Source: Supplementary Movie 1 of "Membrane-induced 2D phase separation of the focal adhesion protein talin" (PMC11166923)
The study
The authors purify recombinant full-length talin and vinculin, two proteins of the adhesions that link a cell's actin skeleton to its surroundings, and mix them without cells, in solution or with lipid membranes, to test how they interact and assemble. Both proteins normally fold into an autoinhibited shape.

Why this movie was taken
It belongs to the first experiments in solution, with no membrane. Talin2 (3 µM, partly labelled with SNAP-AlexaFluor647) is mixed with 3 µM VnDR, a vinculin mutant lacking its autoinhibitory head-tail contacts, at room temperature with 0.25% methylcellulose as crowding agent. It is a confocal time lapse of a large field at the glass surface; there is solution above the focal plane. Cyan is presumably the labelled talin2. Magenta boxes, not present in the first frame, seem to mark areas enlarged at right. Straight seams suggest stitched tiles, though the paper does not say so. Scale bar 50 µm; no clock is printed and the frame interval is not given.

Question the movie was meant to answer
How do the cyan bodies behave over time, in shape, size, number and contact with one another, and what does this suggest about their physical state?

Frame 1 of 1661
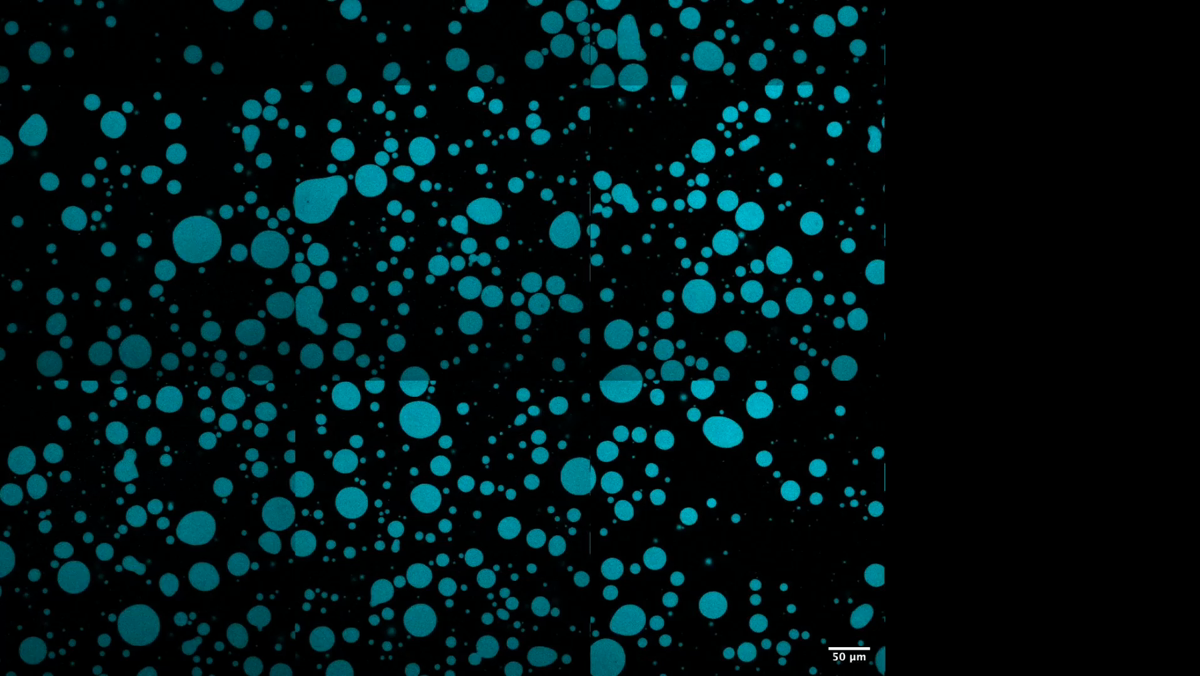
Talin2 has already separated from solution into dense bodies, leaving the liquid between them nearly dark, so most of the labelled talin probably sits inside. In cells, talin links integrins to actin, and vinculin binds helices in talin's rod and reinforces that link. Both proteins normally fold shut, and force helps expose talin's buried vinculin sites. Here there is no force, membrane or actin, but VnDR lacks the head-tail contacts that keep vinculin closed. The likely idea is that open vinculin engages talin at several points, loosening its fold and building a multivalent network, with methylcellulose favouring assembly by crowding. Vinculin is not visible here, so its presence in the bodies is inferred.

The experiment asks whether these assemblies behave as liquids, gels or solid aggregates. Most outlines are smooth and round, from a few micrometres to over 50 µm across, and talin fills them evenly, as expected if surface tension shapes a fluid. A minority are elongated, pear-shaped or lobed; they may be partners caught merging, or bodies held out of shape by the glass. Brightness steps at the tile seams do not indicate different talin content. One frame cannot establish fluidity: liquid bodies should fuse and round up, whereas solids should touch and keep their shapes.

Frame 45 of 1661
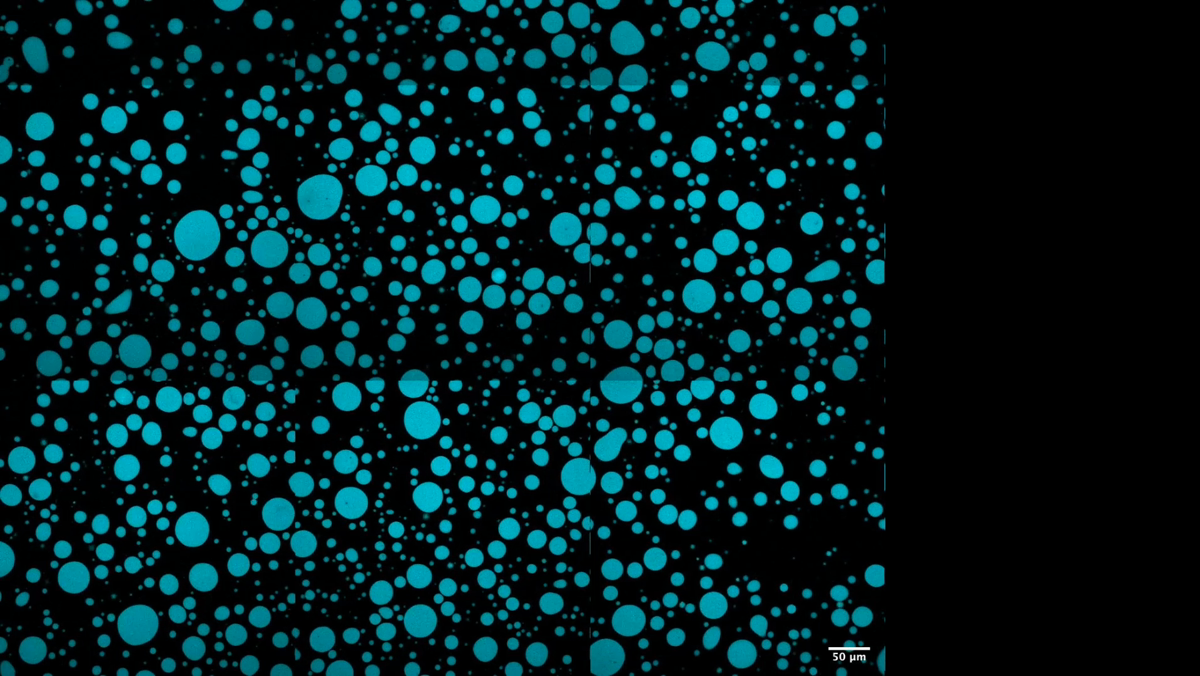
The talin2 bodies now behave like viscous liquid droplets: they merge, and surface tension pulls the joined pair toward a circle. The large pear-shaped body and the lobed one seen at the start have become nearly round. This favours the earlier reading of such shapes as merging partners rather than bodies held out of shape by the glass. Elsewhere, two touching droplets joined through a neck and shortened into a single oval. Small partners are absorbed within a few frames, while the largest body rounds more gradually, as expected when viscosity resists surface tension over a greater distance. Bonds between talin and VnDR must therefore break and re-form, if they hold the network together.

The droplets also grow more numerous despite merging. Many newcomers are already several micrometres wide, so they are probably settling from the solution above, supplying new neighbours for fusion; local nucleation could add smaller ones. Most large droplets barely move, suggesting that they rest on the glass.

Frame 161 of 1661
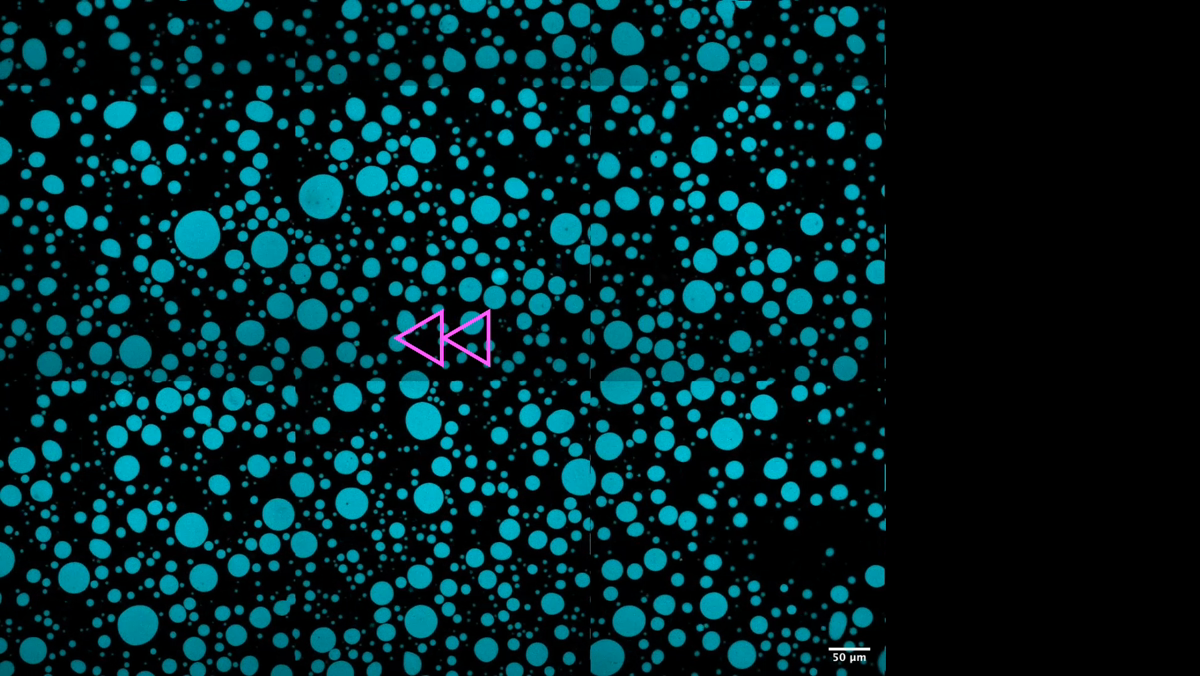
The talin2 droplets go on fusing and relaxing until the recording reaches its last image, while the largest ones scarcely change. Near the centre, two neighbouring droplets, with a small one between them, became a single oval that then grew rounder. An elongated body lower down shortened to a near circle. Both fit surface tension working against a viscous interior. Crowded droplets often sit almost touching without joining, so probably a thin layer of solution or hold on the glass must be overcome first.

Small droplets also keep filling gaps: those in focus rise from roughly 1,000 to over 1,200 despite the mergers, which still favours settling from above, with some local growth. Elongated bodies present at the start rounded where they lay, losing length but staying in place, so such shapes are mostly fusions in progress rather than passing droplets distorted during scanning.

Well before the rewind symbol appears, the image freezes completely. The playback is holding its last image, so this is not evidence that the droplets have hardened.

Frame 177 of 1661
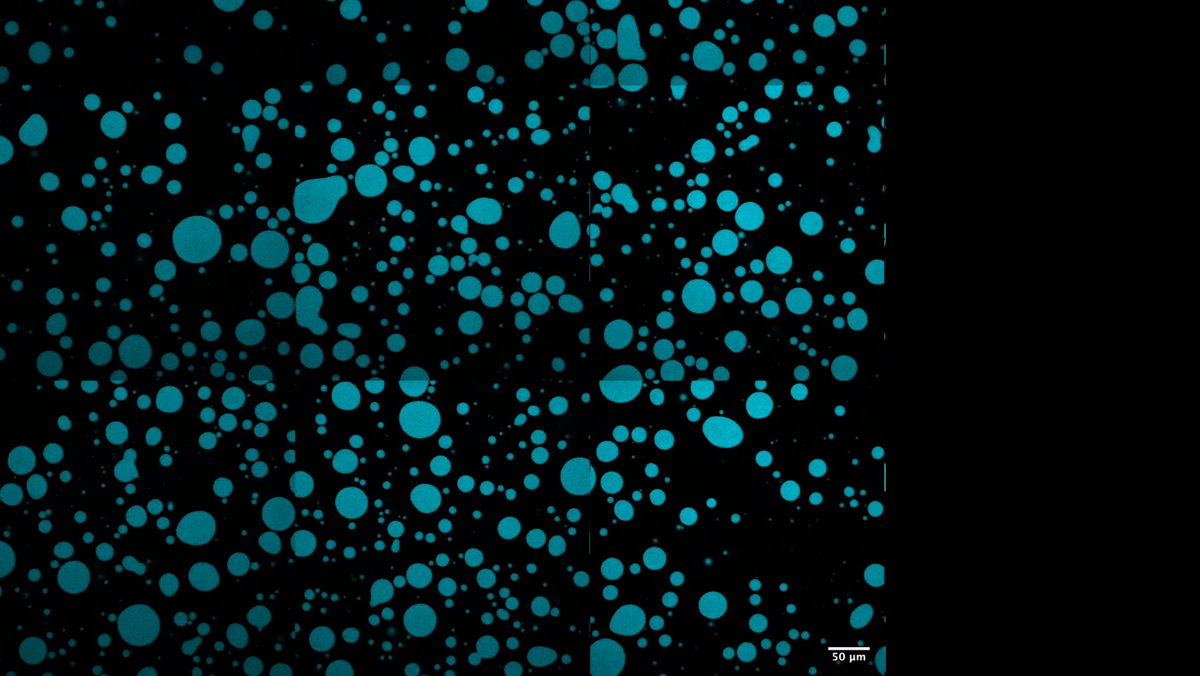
The droplets are not dividing or dissolving here: the rewind symbol shows that the recording is being played backward, so every change must be read in reverse. As it runs back, small droplets disappear and round bodies turn oval, lobed or split into touching partners. By now the symbol has gone and the large pear-shaped body and the lobed one below it are back, so the movie has returned to about its starting state.

Read forward, the same sequence supports liquid behaviour. Right of centre, a chain of touching talin2 droplets becomes one oval body and then rounds, while the tall body near the top contracts into a near circle. Surface tension probably drives both changes.

The droplets are also dimmer at this early state, most clearly on the left. The left side dims, partly recovers and dims again during the rewind, while the right side changes little, so uneven illumination or focus explains this better than steady uptake of labelled talin.

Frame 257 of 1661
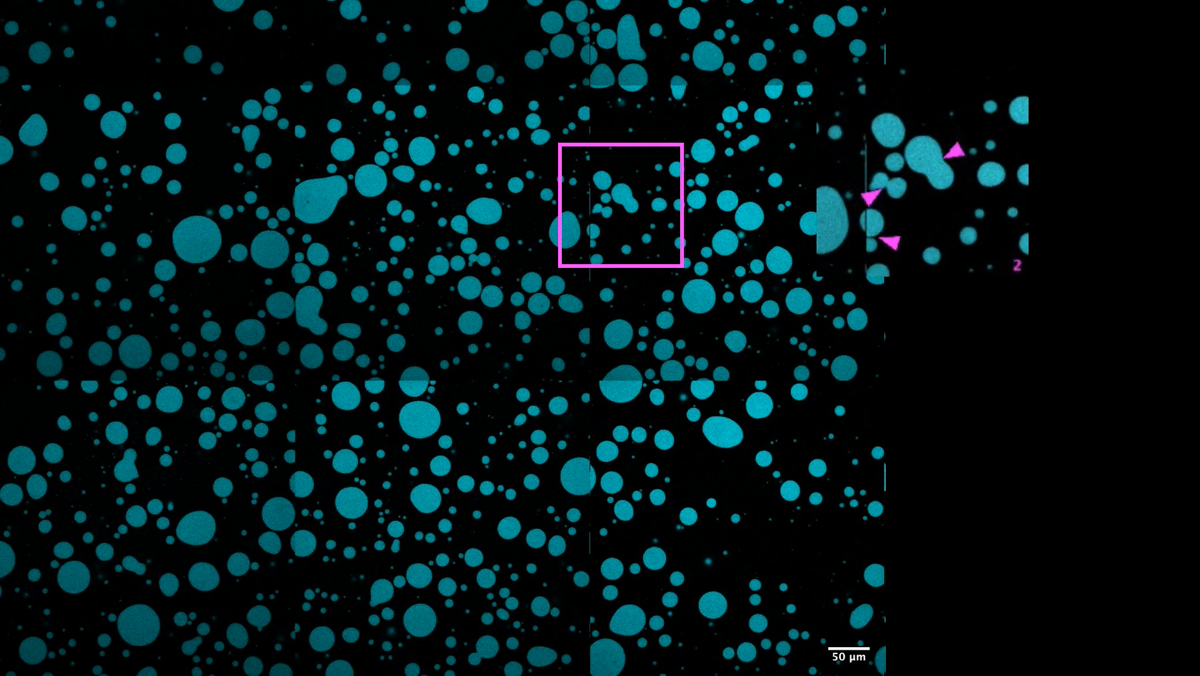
The talin2 droplets do not change in this interval: the recording is held at its starting state while one area is boxed and enlarged, so their stillness does not mean they have hardened.

The enlargement shows candidate fusions at different stages. The largest marked pair already shares continuous talin-rich material across a broad waist, whereas the two smaller marked pairs are touching or nearly so, with their separate outlines still visible. Their flat edges along the tile seam come from stitching.

In a liquid, the inward-curving waist is unstable: surface tension pulls material into it, so the neck should widen and the pair become round, with small pairs finishing first. Talin-VnDR bonds would have to rearrange for that flow. A gel could instead stall as a dumbbell, and solid particles would simply stay stuck together. One still image cannot separate these outcomes, but this is probably the chain that rounded up earlier, which favours liquid.

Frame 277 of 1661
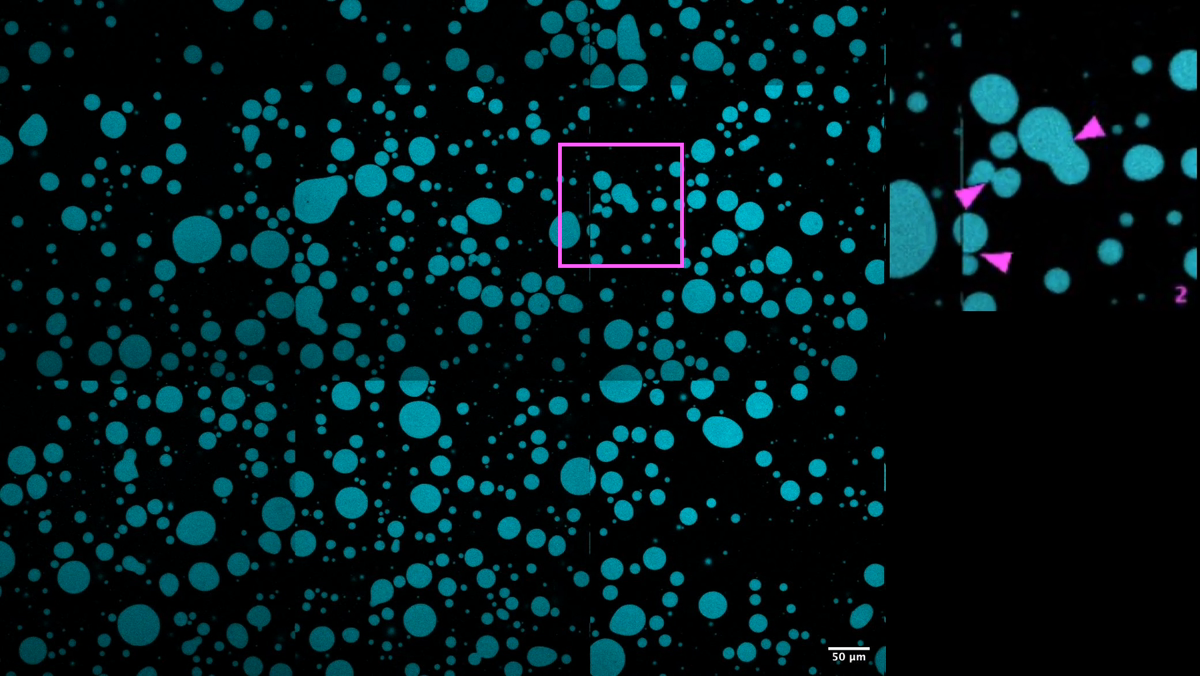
The talin2 droplets did not change here: the recording is still held at its starting state, and the marked droplets look bigger only because the inset is being enlarged, not because they take up more protein. The three marked pairs keep the same outlines and necks, so this says nothing about whether fusion has stalled.

At the larger size, the talin signal runs evenly across the waist of the biggest pair, with no dark gap or bright skin between the partners. That fits a fully opened connection, and argues against two bodies merely pressed together. It does not show that their contents have mixed, since both partners carry the same label. Whether talin and VnDR can rearrange fast enough to flow through the neck must be judged once the pair is allowed to move.

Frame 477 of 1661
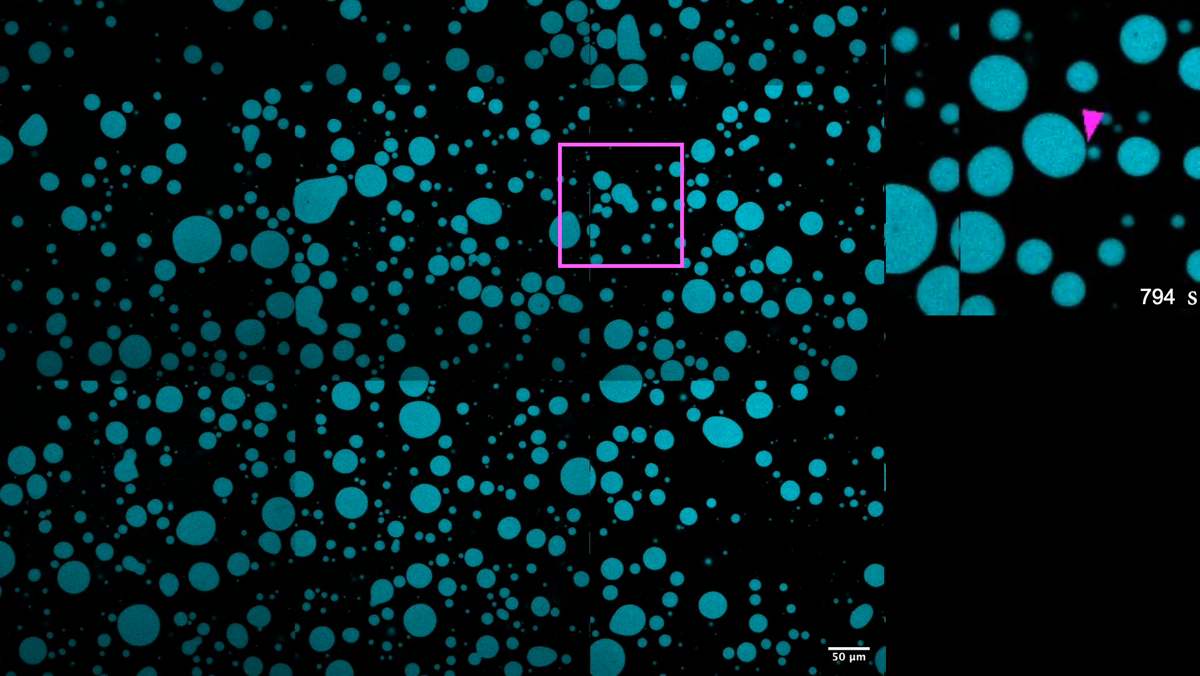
The talin2 droplets flow together as a viscous liquid, and the enlarged region now has a clock running while the wide field stays frozen. The largest pair lost its waist within about 80 s, so it was not a stalled, gel-like dumbbell. It then rounded much more slowly and is still about 1.2 times longer than wide at 794 s. Curvature drives this flow strongly at a neck but weakly in a near circle; drag on the glass may slow the end further.

The smaller pair merged within 32 s, took in the droplet above it at about 104 s, and went from pear to egg to nearly round by 794 s. A further small pair joined across the seam by about 400 s. Relaxation over minutes suggests that talin-VnDR bonds exchange, but that the network resists flow.

Settling now has direct support: a blurred spot at 200 s is a sharp droplet by 248 s, and another blurred at 650 s is sharp by 698 s, as expected for droplets sinking into focus. The pair at the seam was still tapered at 248 s, then bulged on one side and swelled by about half by 480 s with no neighbour touching it, so a droplet probably landed on top and fused from above. A tiny droplet now sits against the large oval, possibly about to fuse.

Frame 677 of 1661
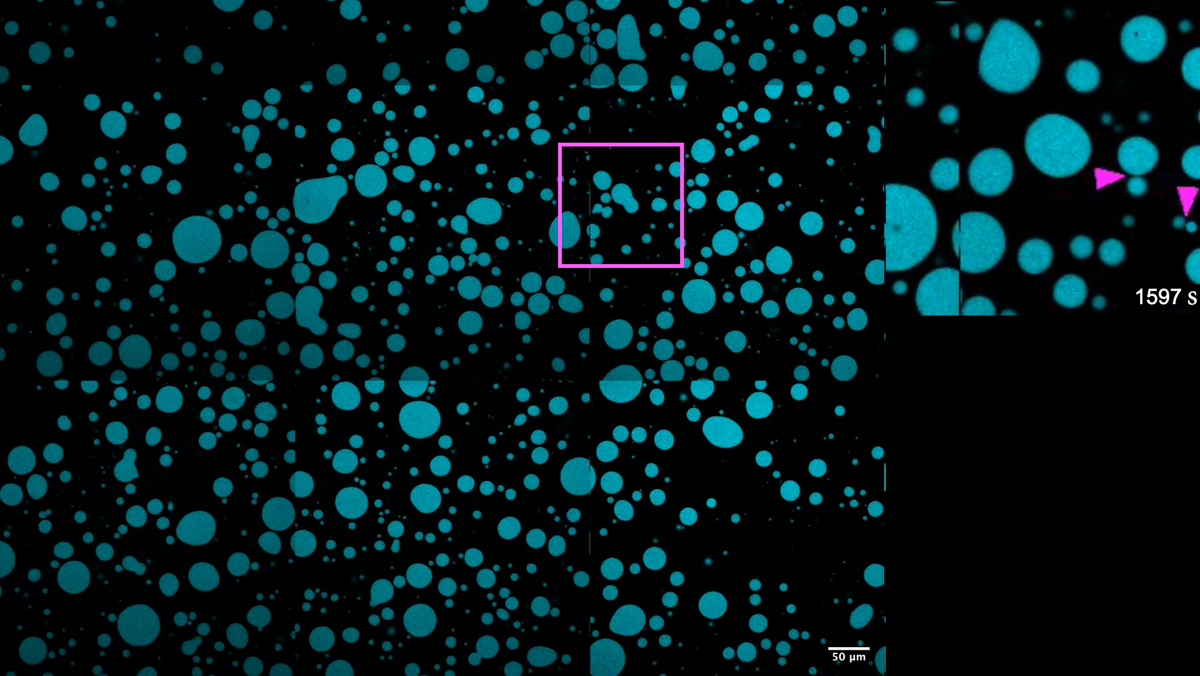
The talin2 droplets are still liquid after almost 27 minutes, fusing one partner after another with no clear sign of hardening. The tiny droplet touching the large oval did fuse: a neck had opened by 859 s, by 931 s it was only a pointed tip, and the body is now nearly circular. The droplet above took in a neighbour on its upper right at about 1040 s, then the droplet above it at about 1280 s, and a tiny one at its side was gone by 1441 s. Its pear shape has since softened to a blunt teardrop: its length fell from 1.5 to 1.2 times its width in about five minutes, against 1.6 to 1.3 for the similarly sized first pair. Talin-VnDR bonds therefore probably still exchange about as readily.

Settling gains another example: a blurred spot at 1332 s is a sharp droplet by 1465 s. It has not joined its close neighbour by 1597 s, consistent with a barrier to contact. Other newcomers now sit against or beside neighbours, possible next fusions.

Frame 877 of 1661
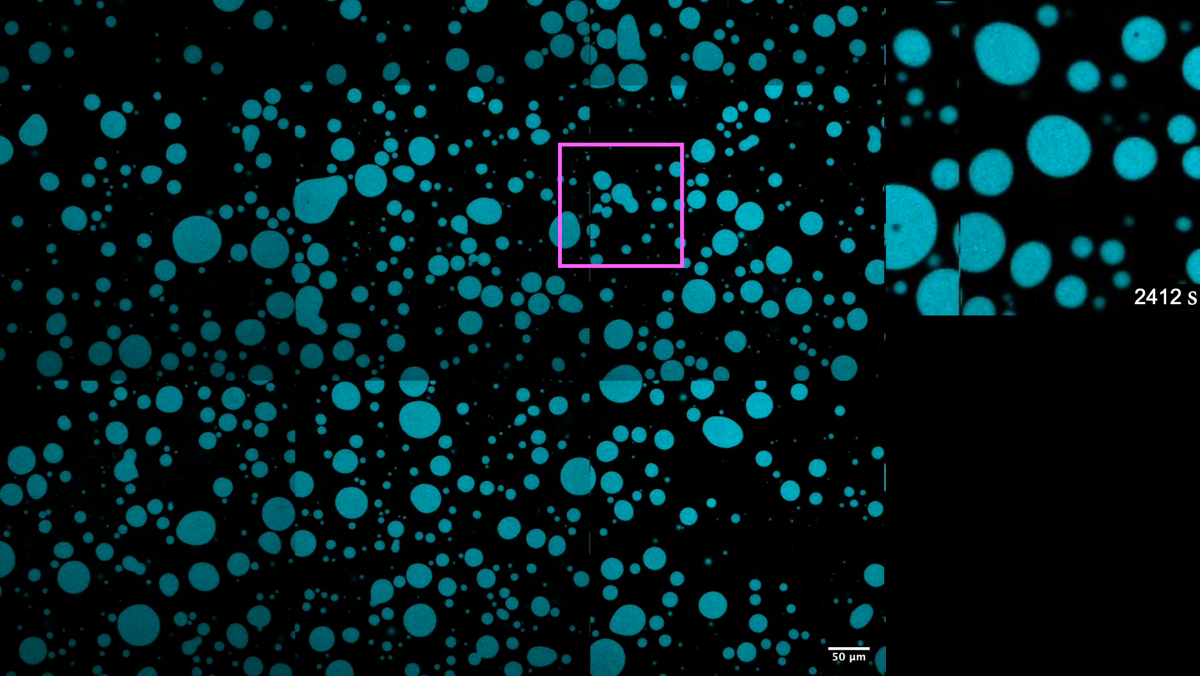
The talin2 droplets keep flowing together at 40 minutes, so the network has not set solid. The marked pair beside the large oval opened a neck at 1634 s, was an egg by 1707 s and nearly round within three more minutes. A small pair near the top joined at about 1750 s but was still oval at 2011 s, and the large body beside it took in a neighbour at about 1730 s.

Lower down, a blurred droplet that sank into focus around 1780 s had joined a larger one through a neck by 1878 s. The waist was gone by about 1930 s, but the oval then shortened slowly, absorbed a tiny neighbour by about 2120 s and is still about 1.2 times longer than wide at 2412 s. Fast at the neck and slow near the circle, it repeats the early fusions, implying that talin-VnDR bonds still rearrange. The marked pair made a body of the same size, about 22 µm, and finished much sooner in the same minutes. Ageing of the material should slow both, so local drag on the glass is the likelier brake.

Two droplets just right of the slow oval remain apart throughout: proximity without contact does not produce fusion.

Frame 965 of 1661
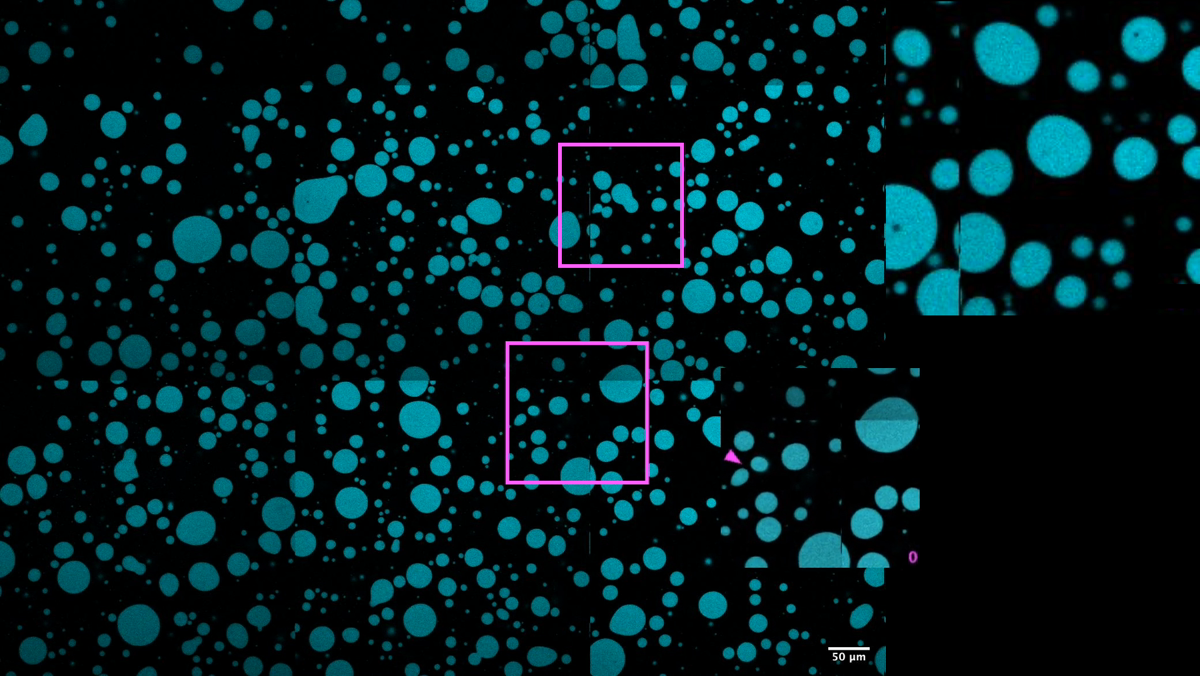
The talin2 droplets do not change here. The first region is held at its last state, about 40 minutes in, while a second area of the starting field is boxed, enlarged and given a new clock at 0. This stillness therefore says nothing about hardening, and the paler signal in the new inset is probably a display difference, not less talin.

The arrowhead picks out two small neighbours, roughly 10 to 15 µm across, that touch or nearly touch. The lower one is oval and points toward its partner; it may be still relaxing from an earlier merger or beginning to join. If talin-VnDR bonds rearrange as readily here as in the first region, the pair should fuse and round within minutes once contact opens. If the thin barrier suggested earlier holds, the two could stay side by side instead. A large egg-shaped droplet across the seam offers a slower comparison, since bigger bodies take longer to round.

